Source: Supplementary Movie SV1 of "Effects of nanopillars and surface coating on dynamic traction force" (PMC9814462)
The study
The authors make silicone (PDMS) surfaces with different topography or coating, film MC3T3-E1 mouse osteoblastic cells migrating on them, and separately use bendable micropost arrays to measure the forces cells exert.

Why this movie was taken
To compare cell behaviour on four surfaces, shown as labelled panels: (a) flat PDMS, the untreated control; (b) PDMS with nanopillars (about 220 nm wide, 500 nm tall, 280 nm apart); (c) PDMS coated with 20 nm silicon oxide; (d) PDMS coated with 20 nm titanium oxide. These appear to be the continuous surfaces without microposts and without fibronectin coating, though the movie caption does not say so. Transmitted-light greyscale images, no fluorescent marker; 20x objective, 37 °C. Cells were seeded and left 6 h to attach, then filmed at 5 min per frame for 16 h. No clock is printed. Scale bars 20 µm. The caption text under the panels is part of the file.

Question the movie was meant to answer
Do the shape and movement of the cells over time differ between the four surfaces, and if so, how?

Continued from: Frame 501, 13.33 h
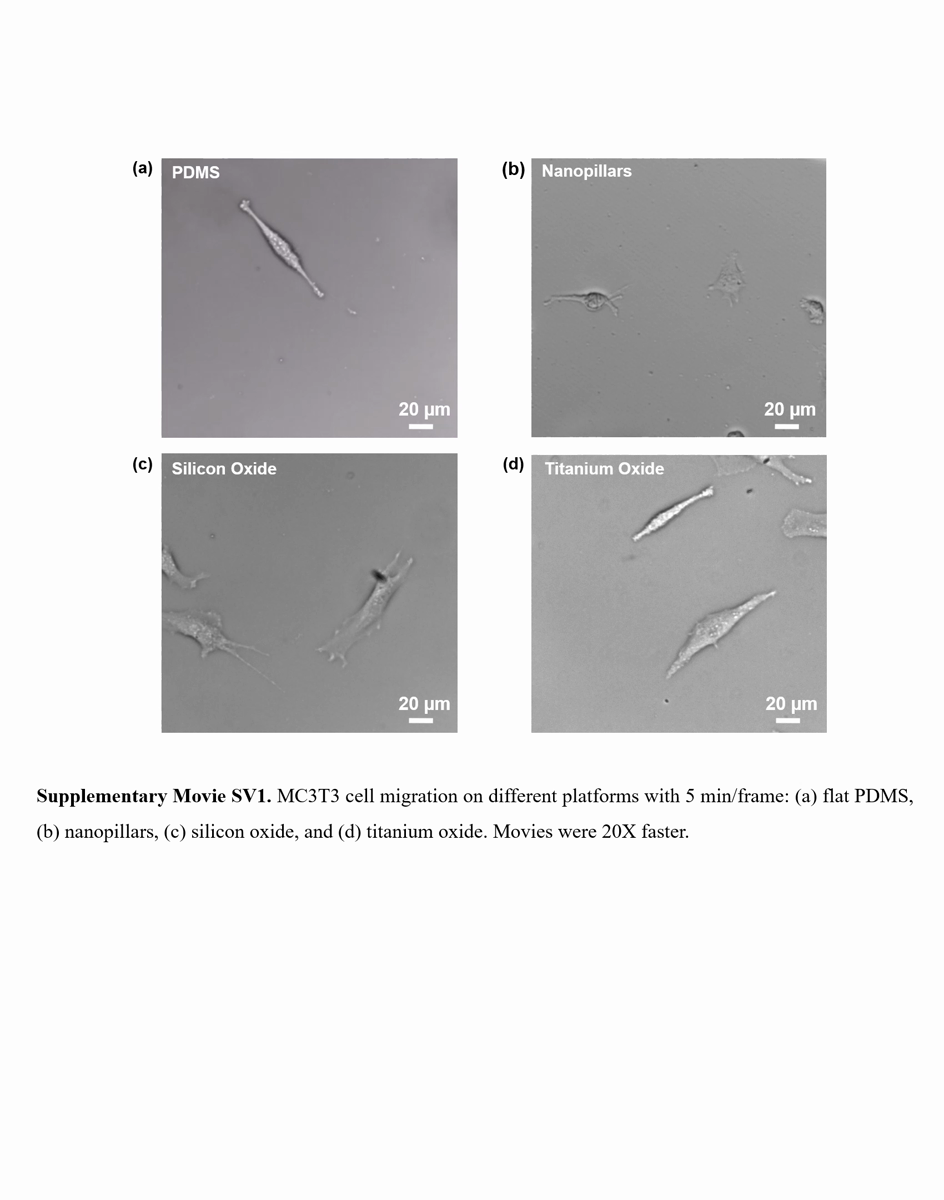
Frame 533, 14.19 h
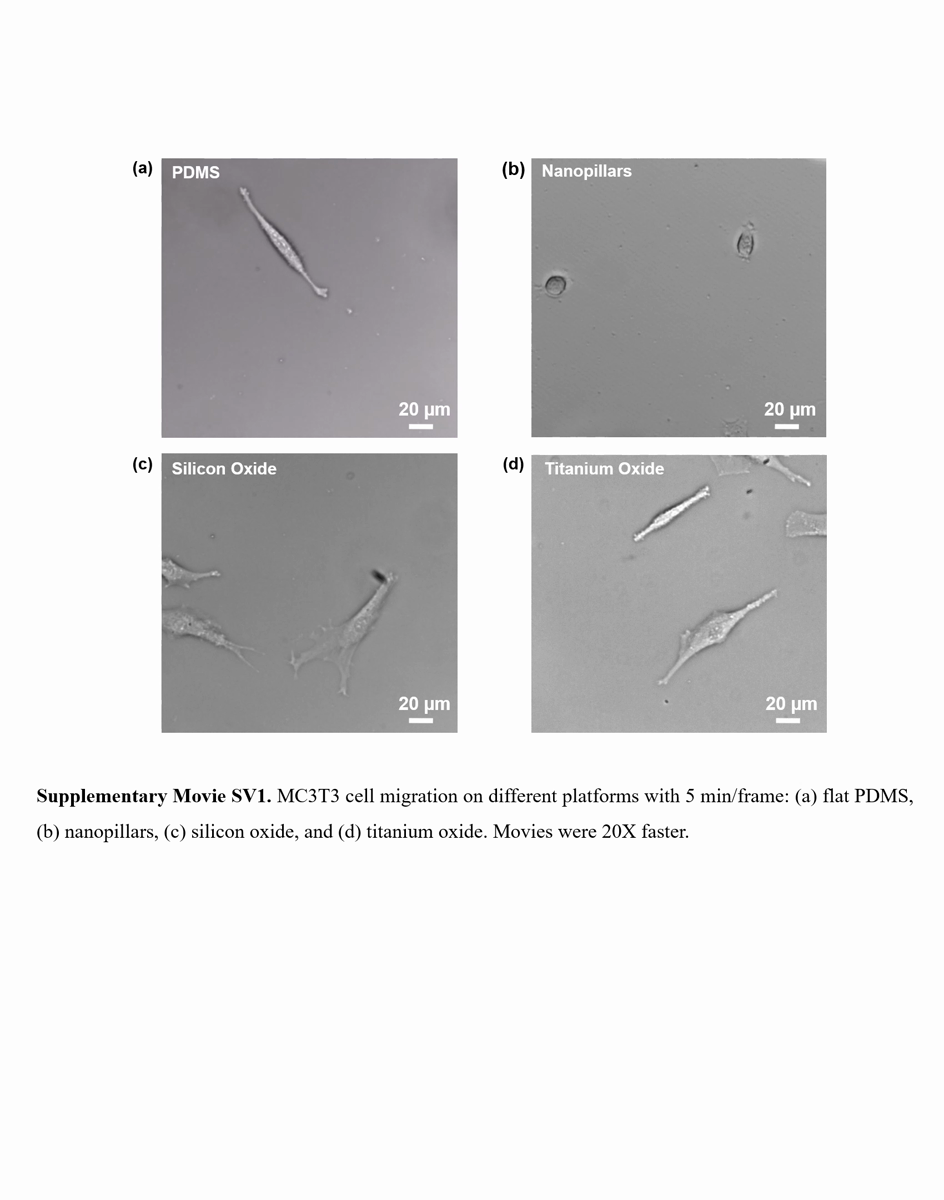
On nanopillars, both visible central-field cells lose the grip I described. The left cell becomes a symmetric spindle by 13.63 h, then is a ball under 20 µm by 13.76 h, its body roughly 30 µm toward its former long process. Probably that end held longer while the other released, so its gain of hold was brief; it then stays round. The central cell stays thinly spread with inward-curved edges between corners until 14.05 h, then collapses by 14.19 h into an oval about 20 µm away, fitting contraction toward the last holding side. The lowest cell is spread thin again at the field edge.

On silicon oxide, the right cell splits its lower end into two broad arms, extending about 30 µm, while its upper end withdraws roughly 20 µm. Protrusion and rear release now overlap, shifting the cell without rounding.

The flat PDMS cell advances its front about 10 µm with its rear fixed. The large titanium oxide cell draws its lower end into a slimmer, slightly longer process.

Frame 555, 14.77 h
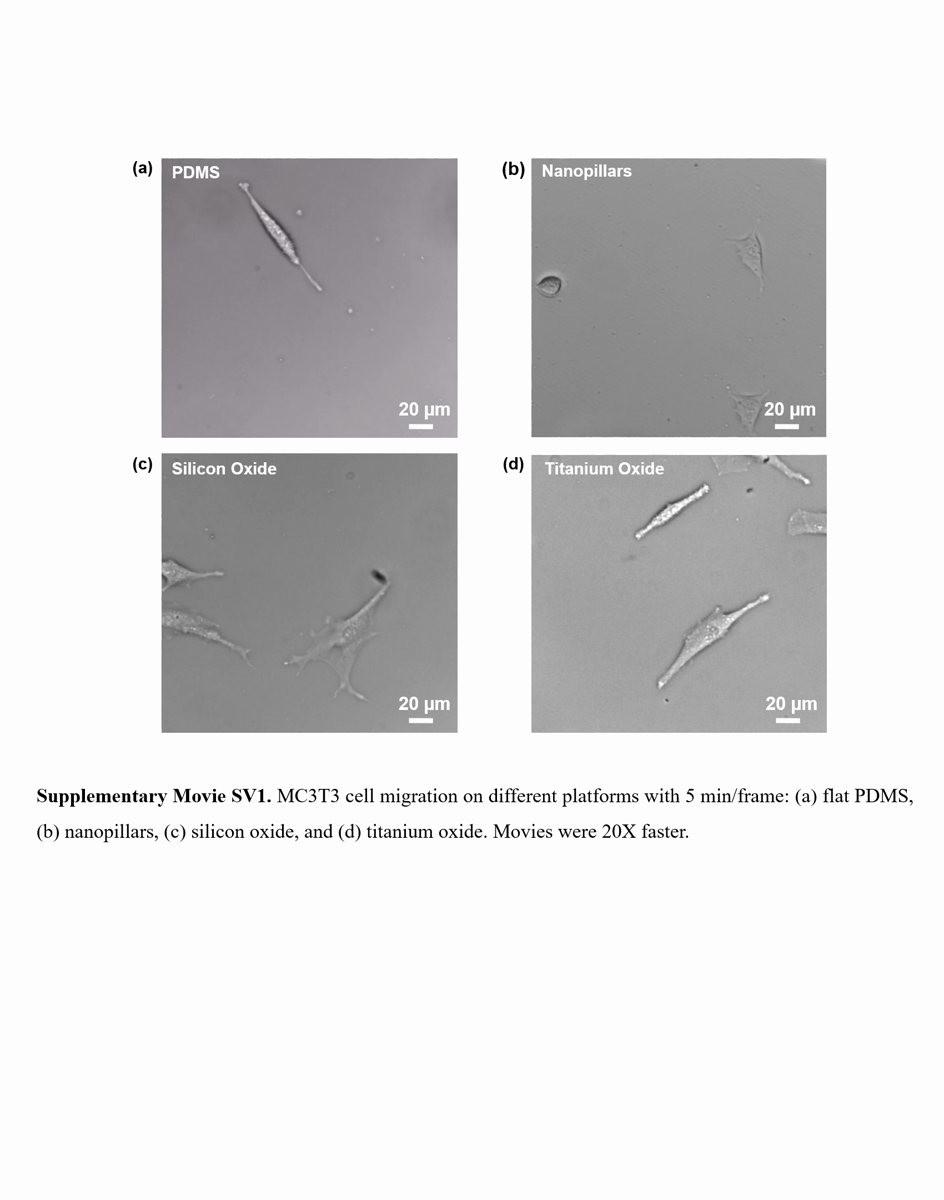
On flat PDMS, the cell begins a second round of tail formation. Its body moves about 10 µm toward the front, which gains only a few micrometres, while the rear process thins into a thread roughly 30 µm long whose tip barely moves. Probably myosin II pulls the body forward while an old rear adhesion holds, as before the earlier snap; release has not occurred yet.

On nanopillars, the central cell's collapse again reverses. It stays a compact oval until about 14.3 h, then flattens, and by 14.77 h it is a thin wedge with a tail, about 50 µm long. The lowest cell makes a whole cycle: spread at the field edge at 14.40 h, it is a ball by 14.45 h, has flattened again by 14.61 h and then forms a fan with inward-curved sides. The left cell stays compact, becoming only slightly pointed. The different view near 14.5 h is an out-of-sequence early image.

On silicon oxide, the right cell swings its lower arm about 15 µm sideways and forks its tip, exploring new grip as its upper end stays nearly fixed. The large titanium oxide cell draws in its upper end by about 7 µm and thickens its lower process, a small shift rather than clear travel.

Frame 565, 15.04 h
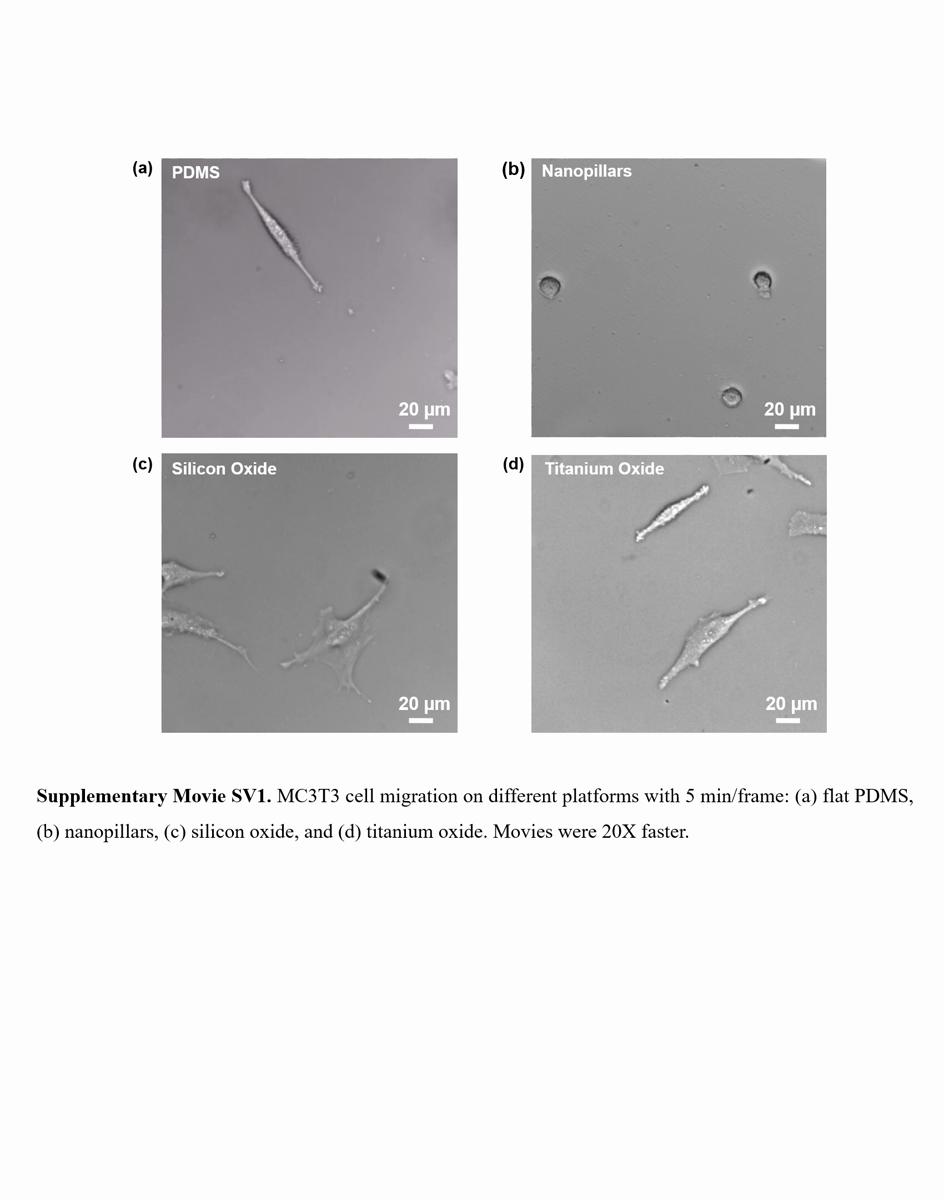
On nanopillars, two more cells lose their grip, leaving all three visible cells rounded together. The lowest cell first narrows from a fan to a lens with thin ends by 14.91 h, while the central cell is still a thin wedge. By 15.04 h both are balls about 15–20 µm across, the central one with a small lobe and displaced roughly 25 µm toward its former tail. Collapse within about 8 min fits contraction toward the last holding site. Their near-coincidence slightly weakens my case against a shared disturbance, though chance could explain it with so few cells.

On flat PDMS, the rear thread thickens by 14.91 h and ends in a small foot by 15.04 h, while the granules of the body stay in place. The expected snap did not follow: cytoplasm probably refilled a tail whose adhesion held.

The right silicon oxide cell loses its lower fork, firms up its side arm and, from about 14.9 h, pushes a new lobe from the opposite side of its body. Titanium oxide cells stay spread, with small edge changes.

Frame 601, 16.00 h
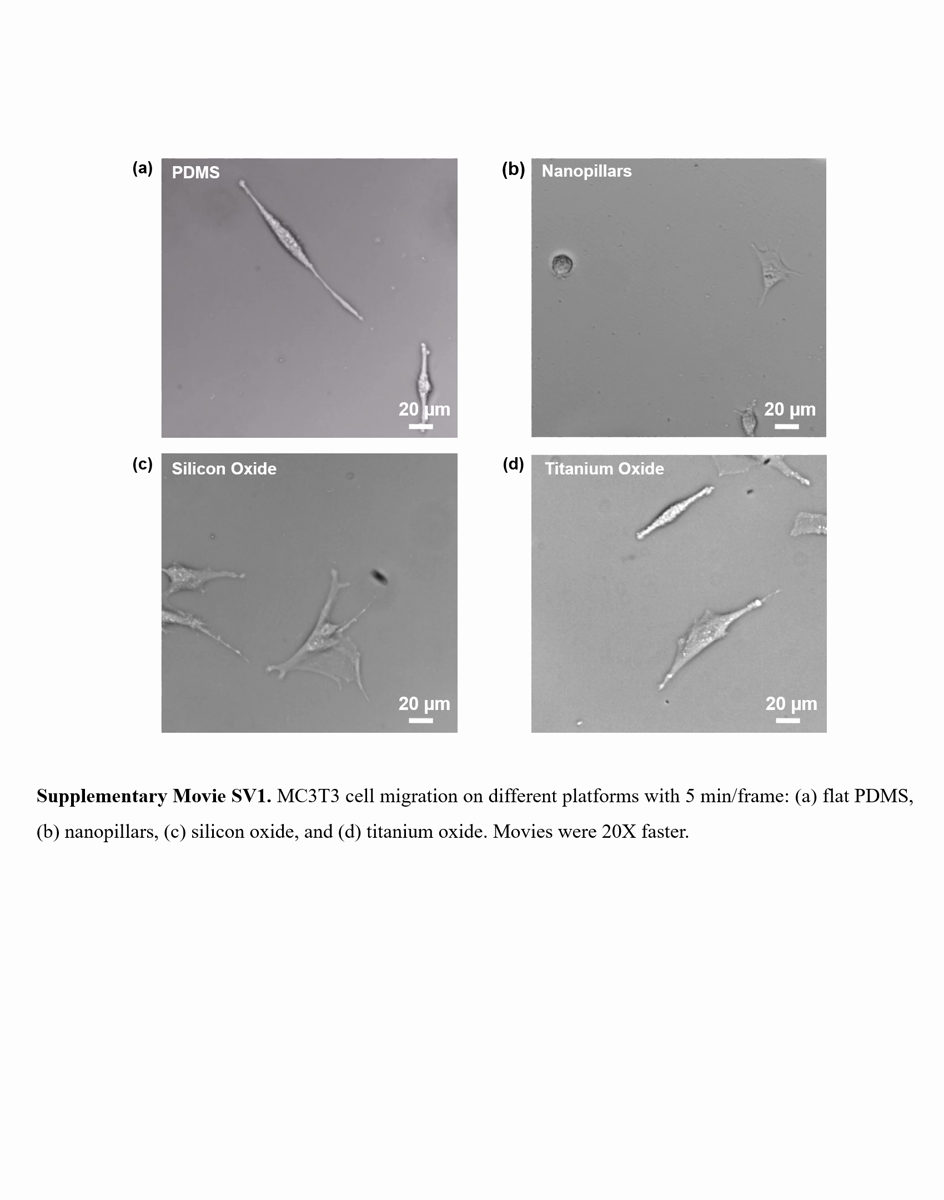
On flat PDMS, the cell reverses polarity. Its former rear, which I read as a held tail refilling, becomes a protruding end: it advances roughly 40 µm, mostly after 15.36 h, and reaches and slightly passes the remnant left by the earlier snap, while the body follows by only about 5 µm. The old front holds position but loses its foot, so the cell stretches to about 150 µm. A second cell enters, first with broad arms, then as a spindle by 15.84 h.

On silicon oxide, the right cell extends its new upward arm to about 50 µm while its old upper process thins to a thread and, from about 15.6 h, pulls off its attachment, probably as tension and adhesion shift to the new arm.

On nanopillars, the central cell re-spreads after 15.36 h into a thin, cornered shape, and the lowest spreads, rounds and re-extends, while the left stays round. Recovery out of step again weakens a shared disturbance. The view near 15.52 h is an early image out of sequence. The large titanium oxide cell adds a fine tip without travelling. Surface differences remain suggestive with so few cells.

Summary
MC3T3-E1 cells move by pushing out actin-driven protrusions, gripping through integrin adhesions and pulling in the rear, probably by myosin II. Adhesions are inferred here. On flat PDMS, the cell was round at 0 h, protruded from about 1.1 h and held a spindle by 4.53 h. It then crawled, slid its tail in and tore it off between about 11.8 and 12.85 h, and sent its rear end outward again by 16 h, stretching to about 150 µm. Nanopillar cells repeatedly spread, collapsed within minutes and re-spread, usually out of step, and wandered. Silicon oxide cells started spread, reshaped large lamellae and arms, and switched polarity: one crawled by 9.12 h, the other swapped arms by 16 h. Titanium oxide cells stayed elongated without rounding. The large one moved only about 10 µm, but the upper one, compared end to end, shifted roughly 40 µm and turned, so my repeated "anchored" missed slow, cumulative crawling.

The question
Partly. Shape and movement differed among the filmed cells: delayed spreading, then a persistent spindle on flat PDMS; unstable spreading and back-and-forth movement on nanopillars; broad, branching shapes with reversals on silicon oxide; stable elongation and slow movement on titanium oxide. The 0, 2.29 and 5.01 h frames show the shape contrast, and 13.33 and 16.00 h show that it persists, although the flat PDMS cell came to resemble the oxide cells in being firmly spread. The 2.43–2.51 and 14.91–15.04 h frames show nanopillar collapses. In fibroblasts, limiting adhesions to 500 nm or less blocks their maturation, and the cells extend and retract many lamellipodia without a preferred direction [PMC3181263]; small adhesions could likewise explain the nanopillar wandering, but those fibroblasts stayed spread. The nanopillar panel is also partly out of order: views near 0.9, 1.8 and 2.7 h come from about 13.6, 14.6 and 15.6 h, and early views reappear near 12.6, 13.55, 14.5 and 15.5 h, so these jumps are not cell behaviour. With one to a few cells per surface and no replicates, the movie cannot establish that the surface caused the differences or rank speeds.

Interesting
1. The flat PDMS cell left a remnant after its rear tore off (visible at 13.33 h), and by 16.00 h its regrown end had reached and slightly passed it along the old tail's line. It may be following adhesive material it left behind: MDCK cells deposit fibronectin and laminin footprints that attract them back and help adhesion [PMC8257581]. Confidence is low; chance along the cell's axis could explain it. Fibronectin and integrin staining, or erasing the track by laser, would test this.

2. The left nanopillar cell moved tens of micrometres with a mostly compact body. Pure drift is unlikely: surface specks stayed fixed, and the body jumped about 23 µm along its own stretched process between 11.63 and 11.79 h. It may haul itself on a few small attachments that soon let go. Confidence is moderate that movement is active, low for how. Paxillin imaging with blebbistatin to block myosin II would test this.

3. The right silicon oxide cell's narrow tip sat at a fixed dark spot until about 5.9 h, reached up to roughly 40 µm beyond it by 10.5 h, contracted its body onto it near 11.4 h, and held it again from about 14.4 h until release near 15.6 h. The spot may be a particle or coating defect that gave it a strong anchor, rather than the oxide itself, though it did not stop the cell from exploring past it. Confidence is moderate for the association, low for cause. Electron microscopy of the spot, paxillin imaging, and seeding cells around placed particles would test this.

